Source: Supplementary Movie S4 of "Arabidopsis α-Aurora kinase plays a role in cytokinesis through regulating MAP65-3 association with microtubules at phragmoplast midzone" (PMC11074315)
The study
The authors work on dividing cells of Arabidopsis thaliana. They study α-Aurora kinase (AUR1 and AUR2) and MAP65-3, a protein that cross-links microtubules, during mitosis and cytokinesis, using mutants, fluorescent fusions and live imaging.

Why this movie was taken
It shows AUR1 in a map65-3 mutant, which lacks normal MAP65-3 function. Its companion, Movie S3, shows the same marker in aur1 aur2 plants complemented by GFP-AUR1, as the control. The single grey channel is GFP-AUR1, expressed from its native promoter; brighter means more GFP signal. Microtubules, DNA and membranes are not labelled. The methods describe confocal live imaging of root meristem cells of 5-day-old seedlings. One panel, 64 frames; the printed clock runs from -02:00 to 19:00, apparently min:s, so about 20 s per frame. What time zero marks is not stated. No scale bar is visible in the frames seen.

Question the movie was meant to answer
Where is GFP-AUR1 in a dividing cell without normal MAP65-3, and does its distribution change over time?

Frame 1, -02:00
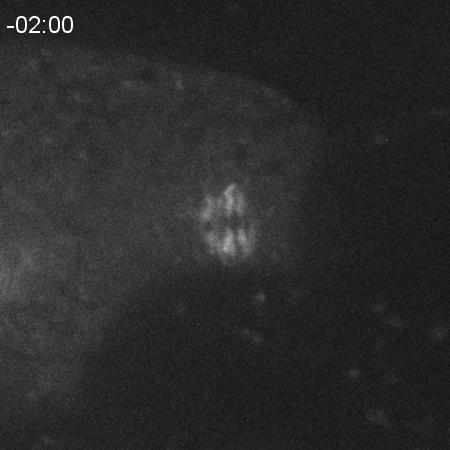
A root meristem cell is in mitosis, with its α-Aurora kinase concentrated on a bipolar spindle. GFP-AUR1 marks bundles that run along the spindle axis and draw together toward each pole, as kinetochore fibres do. The two halves are separated by a gap with little signal, where the unlabelled chromosomes probably sit at the metaphase plate. With DNA unmarked, very early anaphase can't be excluded. A weaker diffuse signal surrounds the spindle and stops sharply at an angular outline, beyond which neighbouring tissue is nearly dark, so it is probably soluble kinase in the cytoplasm of AUR1-expressing cells. This area is large and irregular with no internal wall visible: it could be an enlarged, incompletely divided cell or several adjoining cells, since walls are unlabelled.

In plant cells generally, the spindle separates the chromatids, then microtubules between the daughter nuclei reorganise into a phragmoplast, two opposed arrays that guide vesicles to the forming cell plate and expand outward to the parental wall. MAP65-3 cross-links antiparallel microtubules where these arrays overlap, and its loss widens the midzone gap and often leaves cytokinesis incomplete (PMC9643714). α-Aurora is known from other work to move from spindle microtubules to the phragmoplast midzone, and Aurora kinases can phosphorylate MAP65 proteins.

The experiment asks whether AUR1 still reaches the division midzone without normal MAP65-3. At this stage the mutant has built a two-sided spindle and loaded AUR1 onto it, so any dependence on MAP65-3 would have to show later, as the midzone forms.

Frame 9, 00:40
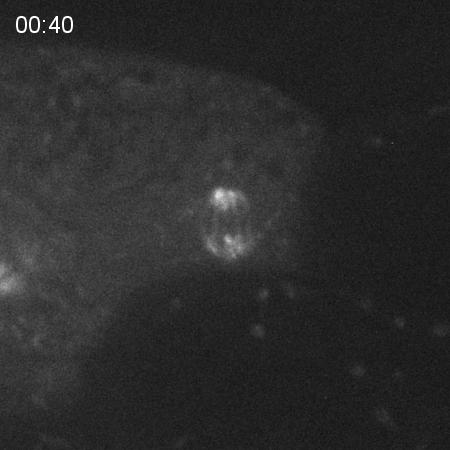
The cell has gone through anaphase onset, and its AUR1 has drawn back toward the two spindle poles. The bundles kept their length at first, then shortened into compact polar caps, mostly around and after time zero, so zero may mark anaphase onset. The poles stay about as far apart as before, which fits anaphase A: kinetochore fibres depolymerise and pull the chromatids poleward, carrying the bound kinase into a smaller space. The chromatids themselves are unlabelled. This late shortening supports metaphase as the starting stage.

Faint AUR1-bearing fibres now span the widened gap, bowing outward at its sides. They are probably interzonal microtubules, the material from which a phragmoplast is built. AUR1 shows no band at their middle, but at this stage that is not yet evidence of a mutant defect.

A second AUR1 focus has brightened since about time zero at the far side of the same diffusely fluorescent area. It may be another dividing cell, or another nucleus of an enlarged mutant cell, coming into focus.

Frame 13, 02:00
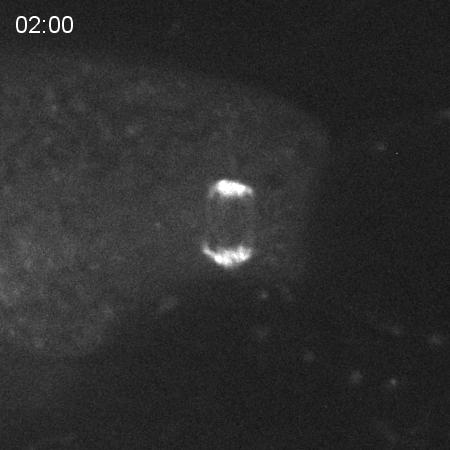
The mutant cell is finishing poleward movement and adding anaphase B. The polar AUR1 masses move apart quickly until about 01:20, then more slowly, a gain of about a quarter in pole separation, while each shortens along the axis and flattens from a ragged cap into a thin crescent. The AUR1-poor interzone thus roughly doubles in length, mostly because the spindle elongates and partly because the kinetochore fibres keep shortening. In other cells, sliding of antiparallel interzonal microtubules drives such elongation; if so here, it can proceed without normal MAP65-3, perhaps through related MAP65s.

AUR1 also brightens in the crescents. Packing onto the shrinking fibres probably contributes, but new binding or a better focal plane could add to it. Without a DNA marker, kinase on spindle remnants cannot be told from kinase beside the chromatids.

Faint AUR1 still outlines the interzone's sides, but no midzone band has formed, and it remains too early to blame the mutation. The second focus faded by about 01:20, so its identity remains open.

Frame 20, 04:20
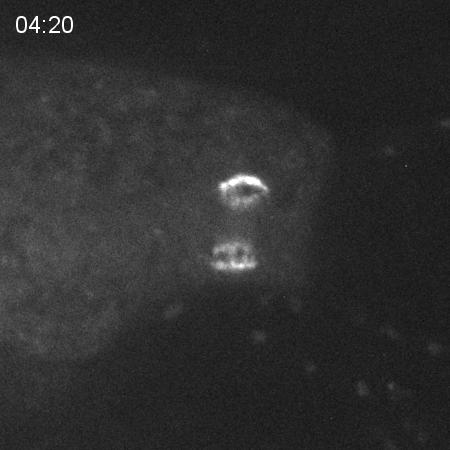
The mutant cell has entered telophase, and AUR1 is spreading from the polar side of each chromatid set to the side facing the interzone. The outer edges of the two sets still drift apart, by about an eighth since 02:00 and more slowly than before, from a late phase of anaphase B or from the sets beginning to swell. From about 02:40, AUR1 streaks extend inward from the crescents. By 04:00 they have joined into an outline around an AUR1-poor core, probably the decondensing chromatin. The set nearer the cell's margin appears perforated, as if kinase lies between chromosome arms or nuclear lobes.

α-Aurora's activator TPXL3 returns to the re-forming nuclear envelope in plant cells, and AUR1 gathers around the daughter nuclei with it (PMC12012799), so AUR1 may be binding reforming envelopes. Microtubules growing from the inner faces to build the phragmoplast could also carry it. The middle of both crescents dims by about a fifth from 03:20 as the inner signal appears, while each set's total signal changes little, which suggests redistribution.

The fibres along the interzone's sides have given way to a faint central haze. AUR1 still forms no midzone band, but neither does the complemented control (Movie S3) this soon after anaphase onset, so its absence is no sign of a defect.

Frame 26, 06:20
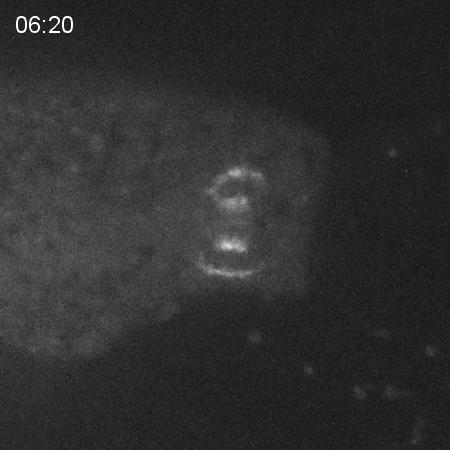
The two daughter nuclei are probably swelling and re-forming, and their AUR1 is separating into two pools. The poleward pool spreads into thinner, wider arcs that move outward while the inner faces stay nearly in place, as expected of an envelope expanding around decondensing chromatin. The set nearer the cell's margin loses its internal AUR1 strands by about 05:40, perhaps as its chromosomes merge into one nucleus. Without an envelope marker, AUR1 on remaining polar microtubules is still possible.

The inner pool contracts into a compact patch facing the interzone, brightest on the nucleus nearer the cell's margin. It persists while the arcs dim, especially after 05:40, and the diffuse cytoplasmic signal rises slightly, so bleaching alone cannot explain the pattern; selective release or relocation is likelier, though focus may contribute. A faint AUR1 column joins the patches, probably on early phragmoplast microtubules, with the patches near their nuclear-side ends. In fixed root cells, AUR1 likewise gathers close to the nuclear surface facing the sister nucleus (PMC12012799). AUR1 thus favours the interzone's flanks, with still no distinct band at its middle.

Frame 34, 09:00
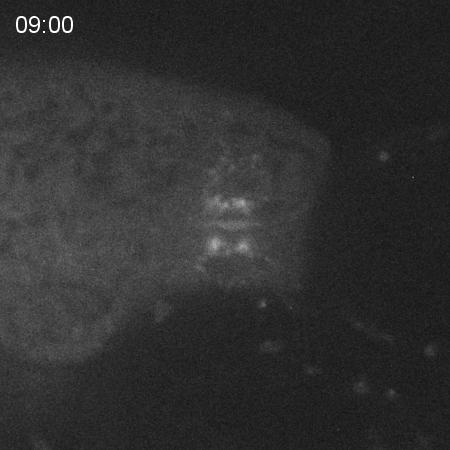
AUR1 has now reached the division plane without normal MAP65-3, though only a minor share of it. A faint central haze resolves from about 07:40 into a thin line, distinct by 08:40, midway between the nuclei and slightly wider than the patches beside it. The line lies where the cell plate should form, and α-Aurora is known at the phragmoplast midzone from other work. The complemented control (Movie S3) gains its faint line at about 07:00, so the mutant is at most slightly later, and the earlier absence of a band reflects stage.

Most AUR1 stays in the two patches near the nuclei, separated from the line by dimmer gaps. These patches widen, and the one nearer the cell's margin splits into two foci, with its partner thinning centrally later. This may reflect a phragmoplast hollowing into a ring as central microtubules disassemble, seen in cross-section.

The poleward arcs break into fading specks, suggesting AUR1 is leaving the nuclear periphery or polar microtubules. The nuclear-side bias is not a mutant trait in itself: the control shows the same two patches flanking its line.

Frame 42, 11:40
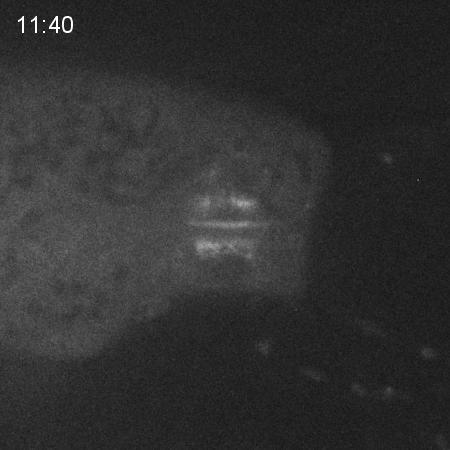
The mutant cell is expanding its division apparatus sideways, and more of its AUR1 now sits at the division plane. The midline signal sharpens and steadily brightens relative to the nuclear-side patches, and lengthens by roughly half, its faint tips reaching past the patches. This fits a cell plate growing outward as vesicles fuse at its margin, so assembly appears to proceed here without normal MAP65-3; attachment to the parental wall isn't shown. Because the line is continuous and strongest centrally, AUR1 probably stays on plate already laid down, rather than only at the growing edge.

The patches broaden too, as an expanding phragmoplast would, but keep their distance from the line across the dim gaps. The patch nearer the cell's margin dims and fills in between its two foci, while its partner opens a central gap. That mismatch weakens my earlier reading of a hollowing ring; uneven microtubule bundles or changing focus could explain it. The poleward specks have nearly gone. AUR1 is probably shifting toward the plate, though new recruitment could contribute.

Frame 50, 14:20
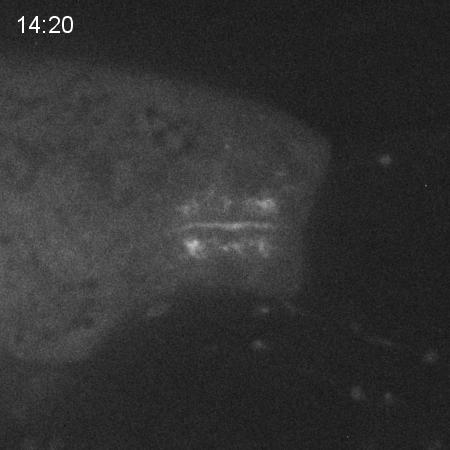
The mutant's phragmoplast is probably expanding outward while its central microtubules disassemble, with AUR1 following its nuclear-side ends. Both AUR1 patches widen by about half, faster than the midline, so their outer edges now reach nearly as far as its ends. Their strongest signal moves to the flanks. The patch nearer the cell's margin, which had been filled in, thins centrally from about 12:00, and its partner's middle fades further later. This paired change revives the hollowing-ring reading that I weakened last time, although the dim central specks suggest that clearance is patchy or incomplete.

AUR1 on the midline lengthens modestly and stays continuous across the cleared centre, supporting retention on plate already laid down. The line becomes slightly wavy, as a young, flexible plate might. The gaps between line and patches barely change, so two AUR1 pools persist: one probably on the plate, the other away from the midzone. Expansion shows no sign of slowing without normal MAP65-3: the patches are about twice as wide as the space between them, whereas in the control cell (Movie S3) they are still only about as wide as that space at this time after anaphase onset. One cell of each genotype cannot establish a difference in rate.

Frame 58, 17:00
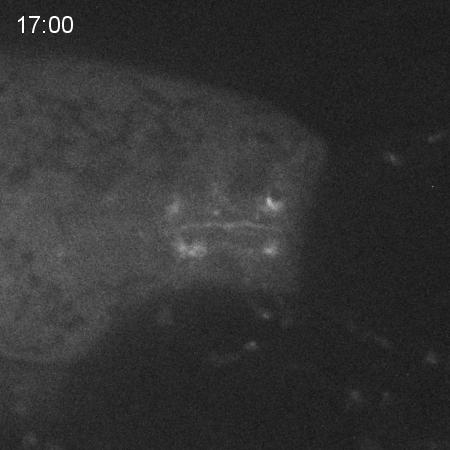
The mutant's phragmoplast has probably become a ring, with AUR1 following its expanding rim. Both nuclear-side pools lose most of their central specks, first noticeably around 15:20 and more fully by 16:00, leaving four corner foci, as expected when a ring is cut in cross-section. This strengthens the hollowing reading, although a speck and faint haze remain inside. The paired foci move apart by roughly a quarter, while the midline lengthens only slightly, so the outer foci now flank its tips.

AUR1 on the midline loses over a third of its contrast, gradually at first and faster after 16:00, when the line also bows more, yet it stays continuous. The foci remain bright, so bleaching alone is unlikely; the kinase may be leaving older plate, though a plate bending out of focus could contribute. The bowing fits a plate that is still flexible.

The foci come no closer to the line, and the pair nearer the cell's margin draws slightly away from it, so AUR1 still favours sites away from the midzone. A faintly rimmed, AUR1-poor area beside the other pair may be that daughter's nucleus. Attachment to the parental wall still isn't shown.

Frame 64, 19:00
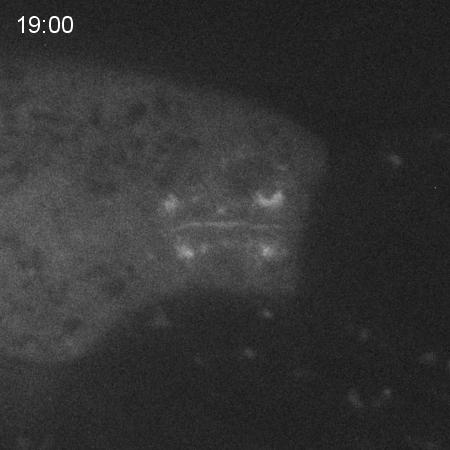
The mutant cell's phragmoplast has nearly stopped widening, while its AUR1 keeps rearranging along the rim. The four corner foci hold almost the same spacing along the plate but sit slightly farther from it, and the inner part of the double focus nearer the cell's margin fades, leaving one main focus, as expected if inner microtubules continue to disassemble. One focus of the other pair spreads into a cup beside a rounded, AUR1-poor area, whose faint rim supports its reading as the daughter nucleus. This AUR1 may sit on microtubules at the nuclear surface or on the envelope itself.

The midline stays continuous but becomes smoother, and its ends extend faintly. The plate may be straightening as it matures, though a changed focal plane could contribute. One end lies close to the fluorescent area's side boundary; at the other, cytoplasmic signal continues without a visible wall.

Without normal MAP65-3, then, AUR1 moves from spindle to polar crescents to nuclear-side patches, with a smaller pool at the division plane. The control (Movie S3) shows the same sequence, so AUR1 can follow it without normal MAP65-3. The movie ends with both pools present and plate attachment unresolved.

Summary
A dividing root cell first separates its chromosomes on a spindle, then builds a phragmoplast that guides cell-plate assembly outward. α-Aurora kinase moves between these structures. In this *map65-3* cell, GFP-AUR1 marks a bipolar spindle at -02:00. From about 00:00 its bundles shorten toward the poles, and as the poles then move apart they become bright polar crescents by 02:00, as expected of anaphase A followed by anaphase B. Between 02:40 and 06:20, AUR1 also appears on the interzone-facing side of each chromatid set, while the polar signal spreads and fades, probably as nuclei re-form. Two nuclear-side patches remain, probably near the distal ends of phragmoplast microtubules. A midline appears from about 07:40, is distinct by 08:40, brightens until about 13:20 and loses nearly half its contrast by 17:00; it probably lies on the cell plate. From 12:00 to 17:00 the patches widen and clear centrally into four corner foci, consistent with a phragmoplast ring in cross-section. By 19:00 widening has nearly stopped, with the midline still continuous. Plate attachment is not shown.

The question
The movie answers this clearly for one cell. AUR1 distribution does change: spindle (-02:00), polar crescents (02:00), then two nuclear-side pools flanking a thin midline (09:00), with the pools moving outward as the midline lengthens (14:20, 19:00). AUR1 therefore reaches the division plane without normal MAP65-3. The complemented control cell (Movie S3) goes through the same sequence: its faint midline appears at about 07:00, also flanked by brighter nuclear-side patches. In other work, AUR1 likewise gathers near the nuclear surfaces facing each other (PMC12012799). The side pools and the midline's timing therefore give no sign that AUR1 needs MAP65-3 to reach its sites. One possible difference is late: the mutant's midline fades while its side foci stay bright, whereas the control's midline persists and its side foci fade. With one cell of each, recorded for different lengths of time, focus or stage could explain this; quantification across cells is needed.

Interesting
1. Nuclear-side foci keep nearly the same distance from the midline while moving outward (09:00–14:20), then draw away by roughly a quarter (by 19:00). Phragmoplast microtubule length may be regulated, with AUR1 near or beyond their minus ends, and AUR1 may later shift toward the nuclear surface. The spacing is clear, but the location is moderately certain. Co-imaging tubulin and a γ-tubulin complex marker in both genotypes would test it.

2. AUR1 persists along the whole midline after the centre clears (14:20–19:00), though dimmer. It may bind plate membrane or associated proteins independently of dense microtubules. Confidence is moderate, because sparse microtubules could remain. FM4-64 with a tubulin marker, brief microtubule depolymerisation and FRAP would distinguish these.

3. AUR1 appears on the interzone side as the polar pool fades (02:40–06:20), and one late focus cups a probable nucleus (19:00). Kinase may be handed over through the nuclear envelope or perinuclear microtubules. Confidence is low; focus changes could contribute, and the diffuse cytoplasmic signal also rises, so exchange with a soluble pool is possible. Photoconvertible AUR1 with envelope and microtubule markers, imaged in z-stacks, would test transfer against new recruitment.

